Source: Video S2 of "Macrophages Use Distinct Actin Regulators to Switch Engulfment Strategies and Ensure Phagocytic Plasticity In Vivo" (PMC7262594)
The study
The authors film macrophages in living Drosophila embryos as they take up dead cells and other material, and ask what part different regulators of the actin cytoskeleton play in this engulfment.

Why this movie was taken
It is part of the basic description of engulfment, before any mutants are tested. Macrophages in stage 12 embryos, on the ventral side, are filmed during uptake of developmental debris; the debris itself is not labelled. There are four rows, one tagged protein each: Arp3 (a subunit of the Arp2/3 complex), Dia (a formin), Ena (the fly Ena/VASP protein) and CLIP170 (used to label microtubules). Left column: the GFP-tagged protein, green. Middle: LifeAct-mCherry, which marks F-actin, red. Right: the two merged. The probes are expressed specifically in macrophages. Frames are maximum-intensity projections of spinning disc confocal stacks (0.5 µm slices), one every 30 s, with the clock at bottom right running from 0 to 240 s. Scale bar 10 µm.

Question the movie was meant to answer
Where in the macrophage is each of the four proteins, relative to F-actin, while the cell engulfs debris?

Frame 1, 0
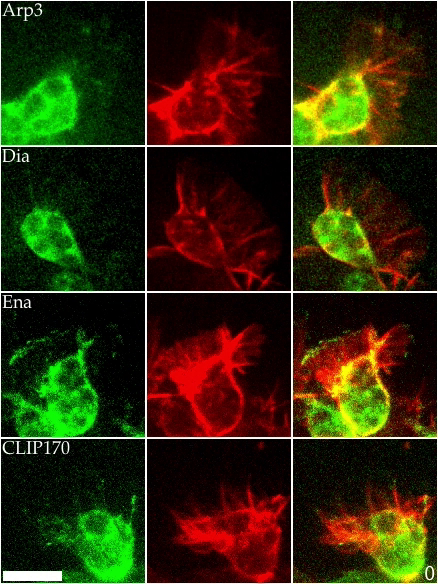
Embryonic macrophages clear debris by pushing out actin-rich protrusions, wrapping membrane around a particle and drawing it into a phagosome. Arp2/3 nucleates branched actin, while Dia, a formin, nucleates and elongates unbranched filaments. Ena protects growing barbed ends from capping, and CLIP170 tracks growing microtubule plus ends. The movie asks where each protein sits relative to F-actin during uptake; each row is a different cell.

All four macrophages are already spread and probing. LifeAct shows a dense cortex and thin lamellae reinforced by actin bundles. Rounded voids in the cell bodies exclude the GFP probes; many are probably phagosomes from earlier meals, though one per cell could be the nucleus. Because the debris is unlabelled, I cannot yet point to a definite uptake event.

Ena is the most clearly polarised, forming a broken line along the outer lamellar edge, beyond most of the F-actin, where barbed ends are expected; it also lies along the cortex. Arp3 and Dia are mainly in the cell body and at its cortex, and faint in the lamellae, though a thin lamella holds little protein in a projection. CLIP170 fills the cell body, surrounds one large void and runs as fine streaks into the actin-rich protrusions, suggesting that microtubules reach into them.

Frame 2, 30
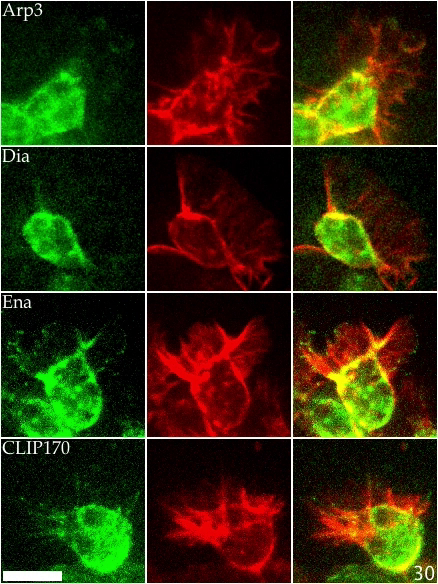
The Arp3 macrophage has probably started to engulf a particle: within 30 s, LifeAct shows a curved, nearly closed band of F-actin about 4 µm across in its outer lamella, several micrometres from the cell body. The shape fits a phagocytic cup, with actin pushing membrane around unlabelled debris, although a small ruffle folding back could look similar. Arp3 gives a matching arc, consistent with branched actin assembling there; it is dim beside the cell body but stands above its immediate surroundings.

The Ena macrophage has remodelled its broad lamella into separate lobes between thick actin bundles, and its other lamella has fanned out. Ena's continuous edge line has broken into spots along the new margins, so Ena probably follows the sites where the edge is being rebuilt; it also remains strong where bundles meet the cortex.

Dia has strengthened along the base of an actin spike, where it was only just detectable before. CLIP170 streaks still reach into the protrusions, and its large void persists, with no clear uptake in either cell.

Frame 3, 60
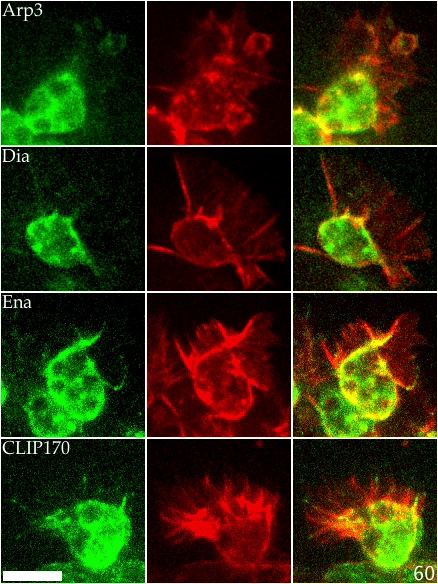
The Arp3 macrophage has closed its actin band into a complete ring about 4 µm across, still out in the lamella, with Arp3 now clearly following it. A closed ring lasting 30 s favours a phagocytic cup over a folding ruffle. Arp3 on the ring suggests that Arp2/3 is building branched actin around the particle, although a projection cannot show whether the membrane has sealed. A second, beaded actin loop has formed beside the cell body on another flank; it carries much less Arp3 for its F-actin, so Arp3 does not simply mark every actin-dense curve.

In the Ena macrophage, the thick bundle on one side has thinned to a spike while the cell body has rounded up beneath the lamella. Ena is concentrated in a continuous arc along that front cortex and out along the remaining large bundle, with a fine hook at a lamellar corner, so it marks both bundles and edges.

Dia has weakened at the spike's base but remains faint along the spike, and it decorates short actin-rich points on the cortex; new straight bundles in the lamella carry little detectable Dia. CLIP170 enters a new prong beside F-actin, and its large void persists without clear uptake.

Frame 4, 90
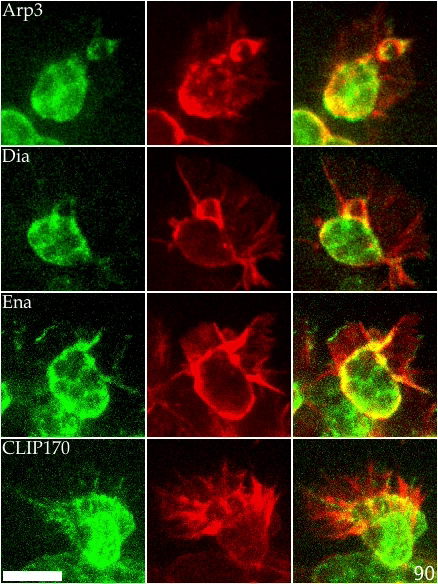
The Dia macrophage now appears to be engulfing too: the two short actin points on its cortex have grown and joined within 30 s, enclosing a space in an F-actin ring about 4 µm across. Those points were therefore probably the arms of an early phagocytic cup. Dia lies along the ring, strongest at its base, so this formin may help extend the arms.

The Arp3 macrophage is bringing its ring in: it has moved roughly 2 µm to the edge of the cell body and tightened, trailing an actin tail outward. Arp3 and F-actin have both intensified there, consistent with continued branched assembly, though compaction would also concentrate them. The cell has also separated from its neighbour, with F-actin thickened at its rear.

Ena again lines a lamellar lobe's outer edge and runs along a lengthened spike, without a clear cup. CLIP170 sends more streaks into the protrusions; small actin-rimmed voids at their base, in place of the large void, could be cups or phagosomes.

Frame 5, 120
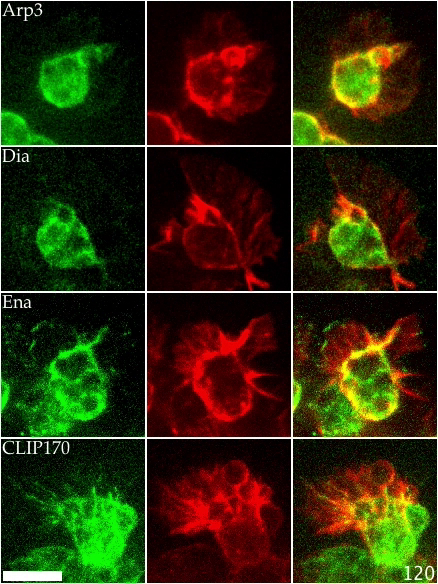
The CLIP170 macrophage now seems to be capturing debris. Within 30 s, a thin F-actin ring about 4 µm across has appeared at the outer edge of its protrusions, probably a new phagocytic cup. CLIP170 streaks approach its base but do not clearly outline it. The actin-rimmed voids at the base of the protrusions persist. A rounded bulge at the cell's side, already there 30 s ago, is filled with CLIP170 that dips only at its centre, and it has only thin F-actin, so it is more likely cytoplasm over an older phagosome than a second cup.

The other two cups are being drawn in. The Arp3 macrophage has rounded up with its tightened ring against its cortex; Arp3 and F-actin persist there and along the outward tail, which has opened into a faint loop, while the thickened rear actin has thinned. In the Dia macrophage, the enclosed space has shrunk to 2–3 µm and Dia now outlines it more completely. F-actin is heaviest on its outer side, where the spikes carry less Dia.

Ena stays on the cortex and largest bundle, and now more clearly rims internal voids, perhaps phagosomes.

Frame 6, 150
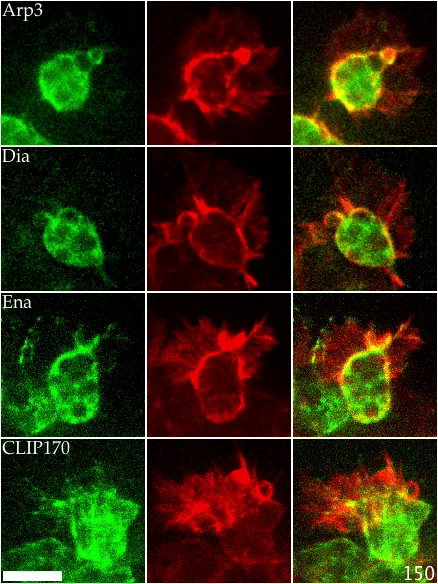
The Arp3 and Dia macrophages now seem to be finishing one meal and starting another. In the Arp3 cell, a rounded void with only thin F-actin lies at the cortex, probably the first particle's phagosome shedding its actin coat. Just outside it, where the tail was, Arp3 forms a crisp ring 2–3 µm across around dense F-actin, probably a second cup; one cup splitting in two is also possible. The Dia cell's first compartment now sits within the cell-body outline, still rimmed by Dia but with less F-actin, while a new actin arch about 3 µm wide, closed on its inner side by the cell body, carries Dia too.

The CLIP170 macrophage's outer ring has collapsed into a solid actin patch with a spike, so that cup either closed tightly or failed. A smaller ring stands at the cell's side; CLIP170 reaches its base without encircling it.

Ena flanks the junction of the cell's two front bundles, which stood apart as a V and have now filled in as a dense two-pronged actin mass, possibly an early cup. Ena also persists on the lamellar edge.

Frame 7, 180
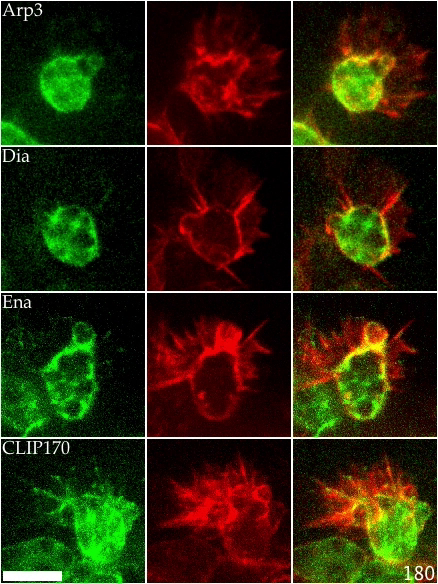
The Ena macrophage has built a cup: the two actin prongs have extended and met within 30 s, making a rounded structure about 4 µm across on the front cortex, which supports the early-cup reading. Ena outlines its whole margin, strongest at the base, while F-actin fills much of the interior in projection. Ena may be promoting filament growth at the advancing rim; its lamellar-edge line has meanwhile faded to a short, weak stretch.

The Arp3 cell's outer ring has lost its dense F-actin, and Arp3 there is dimmer, leaving a faintly rimmed compartment just outside the first particle's phagosome, which remains as a void at the cortex. The outer compartment's actin coat is probably disassembling, as F-actin spreads into patches and lamellar bundles. In the Dia cell, the newer arch has flattened against the cortex with less Dia, so that cup is either being absorbed or has failed.

The CLIP170 cell's dense actin patch has dispersed, and its side ring is fainter. Actin-rimmed voids still stand at the protrusions' base, as they have since clock 90, and CLIP170 now borders two of them on most sides. Microtubules may therefore surround compartments close to the cell body while reaching only the base of cups farther out.

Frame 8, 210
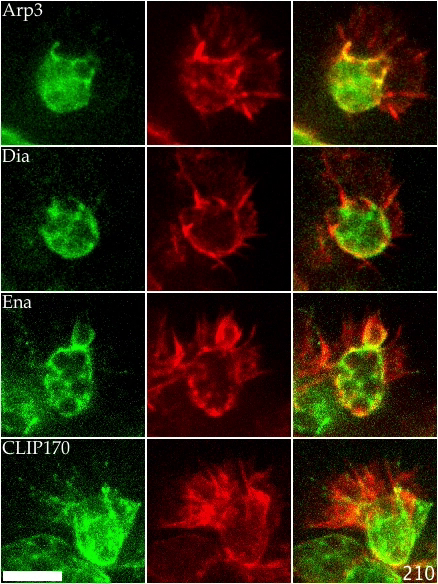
The Ena macrophage is still shaping its cup: F-actin has cleared from the centre to leave a thick-walled ring, consistent with actin being remodelled around a particle. Ena still outlines the ring and is strongest at the neck joining it to the cortex, but the cup has not moved inward. F-actin has thinned along the front cortex and gathered in patches at the rear.

The CLIP170 macrophage has raised two CLIP170-rich arms on either side of a wedge of dense F-actin, where the side ring stood. CLIP170 is low in the wedge itself, so microtubules seem to border the actin rather than fill it; in activated cultured macrophages, too, microtubules and accumulated F-actin exclude each other [PMC9866147]. The ring may have collapsed into the wedge, or two protrusions may lie beside it.

In the Arp3 cell, the first particle's phagosome sits at a corner of the cell body, rimmed more strongly by Arp3, while the second compartment has shrunk to a small, faintly rimmed void pressed against its outer side. A new Arp3-rich, actin-dense hook rises across the front cortex, possibly another cup arm; straight lamellar spikes carry little Arp3.

The Dia cell raises two short curved actin points with Dia at their bases, resembling its earlier cup's start. They flank a Dia-rimmed void, probably the compartment taken in earlier and still under the front cortex. The flattened side arc has faded except for one dense actin patch.

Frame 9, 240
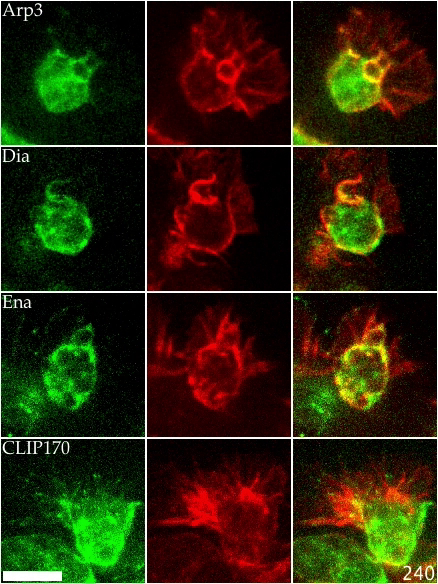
The Dia macrophage is probably starting another cup: within 30 s its two short actin points have given way to a deep C about 4–5 µm across, still open on one side. One point seems to have lengthened and curled over as an arm, while the other merged into the base. Dia follows the curved arm as well as the base, strengthening the case that this formin helps extend cup arms, though a curling ruffle is not excluded.

In the Arp3 macrophage, the first particle's phagosome, which had only thin F-actin at clock 150, now carries a crisp F-actin ring about 3 µm across with Arp3 around it. It was probably recoated by renewed branched assembly; actin can flash repeatedly around closed phagosomes in cultured mammalian macrophages, through Arp2/3 [PMC2920849]. A new cup overlapping it in projection is possible. The smaller second compartment still sits outside it with a fainter rim, and the front hook has shortened beside a rounded void.

The Ena macrophage's cup has lost its thick actin wall, but Ena still rims a compartment there, while F-actin strengthens along the front cortex. A thin Ena line has also re-formed along the edge of a new lamella. The CLIP170 cell's inner arm has gone without a closed ring forming, weakening the cup reading; CLIP170 still fills the outer arm, where F-actin is sparse.

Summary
Macrophages engulf debris by pushing actin-rich arms around it, closing them into a cup and drawing the cup to the cell body, where the actin coat usually thins. The Arp3 cell showed this first: an F-actin band in its lamella (30 s) closed into a ring about 4 µm across (60 s), then tightened against the cortex (90–120 s) and thinned (150 s); a second ring just outside it dimmed by 180 s. In the Dia cell, two actin points on the cortex closed into a ring (60–90 s) that shrank and moved inward by 150 s; a second pair gave way to an open C (210–240 s). In the Ena cell, a V of two front bundles filled in and closed into a cup (150–180 s), whose wall thinned by 240 s without moving clearly inward. The CLIP170 cell made several short-lived rings (from 120 s), none followed to completed uptake. All four cells kept remodelling lamellae meanwhile. Because the debris is unlabelled, cups are inferred from shape, and sealing was never seen directly; in Video S5 of the same study, where debris is visible, similar lamellar rings close around it.

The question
The movie answers this partly. Arp3, Dia and Ena each appear with F-actin around presumed cups. Arp3 follows the ring (60, 120, 240 s), with more Arp3 for its F-actin than a beaded actin loop beside the same cell body (60 s). Dia outlines the cup from its base and along its arms (120, 240 s). Ena rims the whole cup, strongest at its base (180 s), and also marks bundles and lamellar edges (0, 60 s). CLIP170 streaks enter actin-rich protrusions but reach only the base of the outer rings (120, 150 s). CLIP170 borders voids close to the cell body (180 s) and the flanks of a dense actin wedge (210 s), but no cup is clearly lined throughout uptake. One cell per protein, projections and no cytosolic GFP control leave relative enrichment uncertain, and localisation alone does not show that any protein is required.

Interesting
1. The Arp3 cell's first phagosome had only thin F-actin at the cortex (150 s), then a crisp actin ring with Arp3 (240 s), while the second compartment stayed faintly rimmed outside it. The phagosome may be recoated, like the Arp2/3-dependent actin flashes described on closed phagosomes in cultured macrophages [PMC2920849], or a new cup may overlap it. Confidence is moderate that it is the same compartment, low for the mechanism; labelled apoptotic debris, a membrane marker and faster 3D imaging would distinguish these.

2. Ena's lamellar-edge line faded as Ena rimmed the cup (180 s), and a weak line re-formed while Ena still rimmed the compartment (240 s). Engulfment may compete with the leading edge for a limited Ena pool, but the overall Ena signal also fell and the lamella itself was being rebuilt. Confidence is very low, from one cell; photoconvertible Ena, and edge-to-cup ratios measured in many cells, would test it.

3. The Dia cell twice raised paired actin points at its front cortex (60 and 210 s). The first pair joined as a ring; from the second, one arm clearly curled over. The second pair flanked a void that was probably the earlier compartment, so this region may be primed for uptake, more debris may lie there, or actin may be reworking the same site. The priming is a guess; mapping cups against labelled debris and inhibiting Dia acutely would test both site and role.

